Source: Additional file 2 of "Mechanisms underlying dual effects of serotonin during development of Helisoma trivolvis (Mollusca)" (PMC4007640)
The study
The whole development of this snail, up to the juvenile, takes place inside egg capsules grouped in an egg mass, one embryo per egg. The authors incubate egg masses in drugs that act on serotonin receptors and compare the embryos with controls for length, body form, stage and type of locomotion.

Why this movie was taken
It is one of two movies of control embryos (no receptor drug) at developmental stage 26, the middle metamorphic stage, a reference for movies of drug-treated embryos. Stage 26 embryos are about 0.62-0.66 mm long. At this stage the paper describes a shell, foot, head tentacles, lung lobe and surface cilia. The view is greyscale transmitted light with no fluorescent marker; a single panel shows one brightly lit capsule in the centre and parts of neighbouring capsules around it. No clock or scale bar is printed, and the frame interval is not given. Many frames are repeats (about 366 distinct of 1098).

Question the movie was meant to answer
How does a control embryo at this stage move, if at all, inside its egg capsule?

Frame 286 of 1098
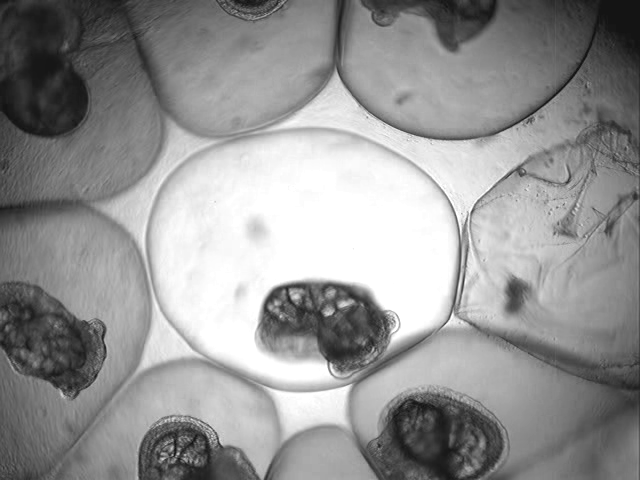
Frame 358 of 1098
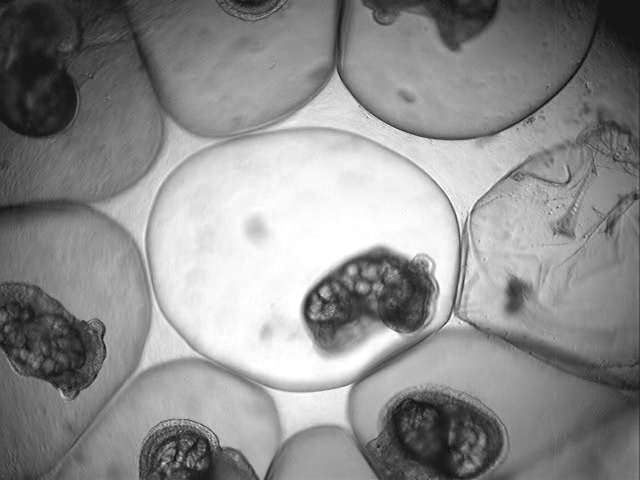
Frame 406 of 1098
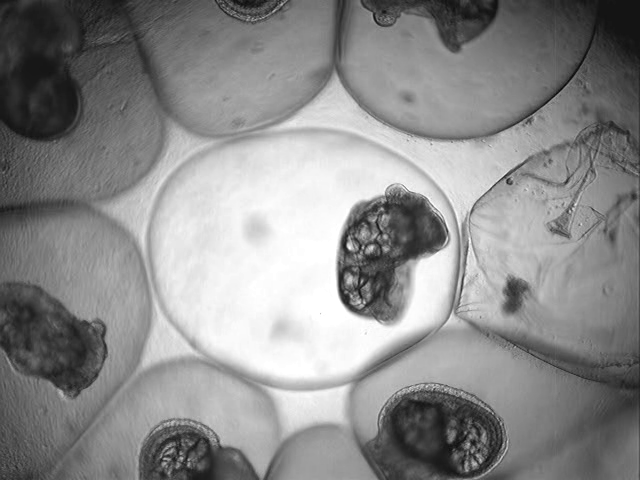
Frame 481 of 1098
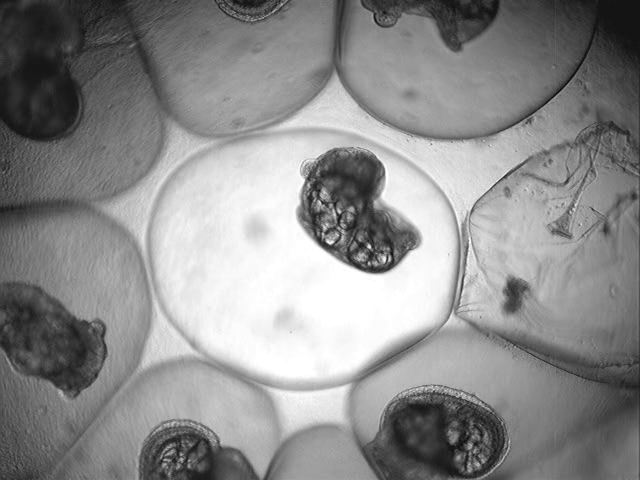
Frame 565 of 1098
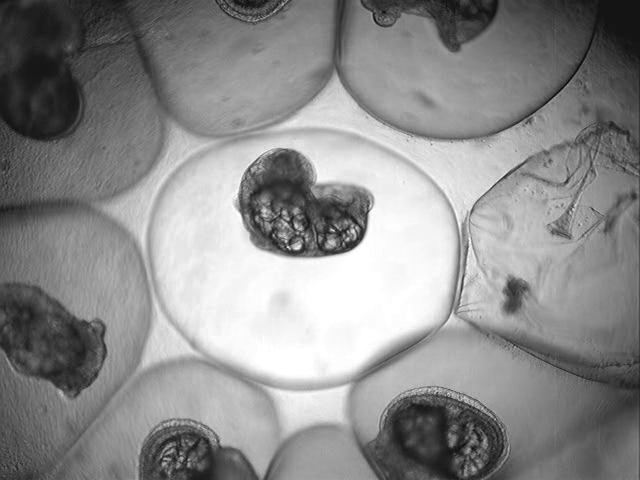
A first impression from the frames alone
The blurred 'second particle' and the later dark particle may be one tracer, so the capsule fluid already circulated during the first lap. The notes treat the blurred second particle (uncovered at 282) and the sharp dark particle (766 onward) as separate, and place the stirring late. Followed through the contact sheets, the blurred particle does more than creep. From 282 to 376 it moves toward the nearby wall and along the embryo's course, then turns back across the capsule and bends toward its starting side by 626-658. That is most of a small loop in the embryo's own circling sense. The dark particle then emerges at 766 close to where the blurred one was at 282-313 and begins almost the same path (766-814). Both have faint material beside them on the same side. The neighbours refocus at about 689-720, which could make one particle sharp without any change in its depth. If it is one tracer, it records a recirculating flow through about two laps. Identity is inferred, because the embryo hides the particle between 667 and 766.

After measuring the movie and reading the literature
Drifting specks may be one, seen twice
A blurred speck and a later sharp speck inside a snail's egg capsule are probably, but not provably, the same bit of debris; either way the fluid was already moving during the embryo's first lap.

A stage 26 snail embryo circles in its capsule. Were a blurred speck on its first lap and a sharp dark speck on its second one piece of debris, showing that the fluid already circulated early?

The test that would settle this cannot be run: the embryo covers the particle between about 655 and 753. What follows concerns one capsule, two tracks and one hidden gap.

The blurred speck is real and moves. It appears at the embryo's tail edge at 253-261, goes down and right, turns up and bends left, and is covered again by about 651-663. Its heading turns the way the embryo's course does, by 215 degrees, but it goes round the capsule centre with the embryo in only 41% of frames. So it makes a small local loop, and free matter was moving in the first lap whatever its identity.

The dark speck appears at the same edge one embryo lap later (261 and 757). It repeats the earlier path for about 50 frames, then diverges and moves about twice as fast.

Neither refuter is met. No second particle was found after 753, and a detector challenged with real blurred images recovered 109 of 114 at typical contrast but only 23 of 38 at the faintest. The rim was not searched and the embryo covers about 38% of the searched region. The gap needs only 0.4 px/frame. Blurring the dark image reproduces the blurred one at 337-349 with 0.87-1.05 of its darkness, and the tilt agrees. But unrelated particles in another movie fit nearly as well, and other frames give poor ratios. I put one particle at about 0.7.

Refocusing alone does not explain the sharpening. The dark speck stays sharp when focus moves away at 805-811, and is less blurred than the earlier speck in similar focus. One particle would also have to change depth.

What drives the motion is untested here. Speed does not follow distance to the embryo, and my earlier claim that it was fastest just behind it is withdrawn. Ciliary flow remains likely from established knowledge.

Moving debris is seen in 3 of 3 other movies. The source paper already says that surface cilia mix the capsular fluid and that rotation mixes it and aids oxygen delivery; Figures 1, 2, 3 and 7 show no flow. A Lymnaea paper gives the same function to rotation. What remains is one particle's path: a small addition to known biology.

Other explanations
1. Two separate pieces of debris (about 0.28). For: different depth, different speed, weak specificity of the image match, unsearched rim. Against: no second particle found after 753; similar tilt and companion cloud.
2. Debris shed by the embryo on each lap (part of rival 1). For: emergence at the same body edge. Against: the blurred particle is seen being covered at 635-663, so covering and uncovering is enough.
3. Optical dirt or noise (about 0.01). A fixed blur near (255,230) exists but does not move; both particles do.
4. Settling or thermal convection instead of embryo-driven flow. Not excluded: no speed-distance relation, and the blurred particle shares the embryo's sense round the capsule in only 41% of frames. The turning path speaks against simple settling.
5. Stirring that begins only late. Rejected by the first-lap track; a faint unidentified blob also drifts left at 67-217. The motion is, however, about twice as fast in the second lap.

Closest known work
Nearest opened: PMC4007640 (passages), the source itself. Same: capsule fluid is mixed by cilia and by rotation. Left as new: only one particle's path through this capsule. PMC11942300 (opened in passages): Lymnaea embryo rotation in rpm, said to aid oxygen and nutrient exchange; no flow track in the passages read. PMC7200650 (abstract only): particle-measured ciliary vortices at coral surfaces. Ten searches (34 among them) gave no open paper tracking a particle in a snail capsule; the source's refs 27 and 29 were not read.

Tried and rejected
My earlier statement that the particle is fastest just behind the embryo is withdrawn: no speed-distance relation. My earlier reliance on matched darkness is weakened by the S3 null. Tracking after about 629 jumped to the embryo edge and was dropped. First detector locked onto the capsule wall, redone. Merged templates redone. The S1 automatic track failed for many frames; images used instead. Focus scores are uncalibrated principal components.

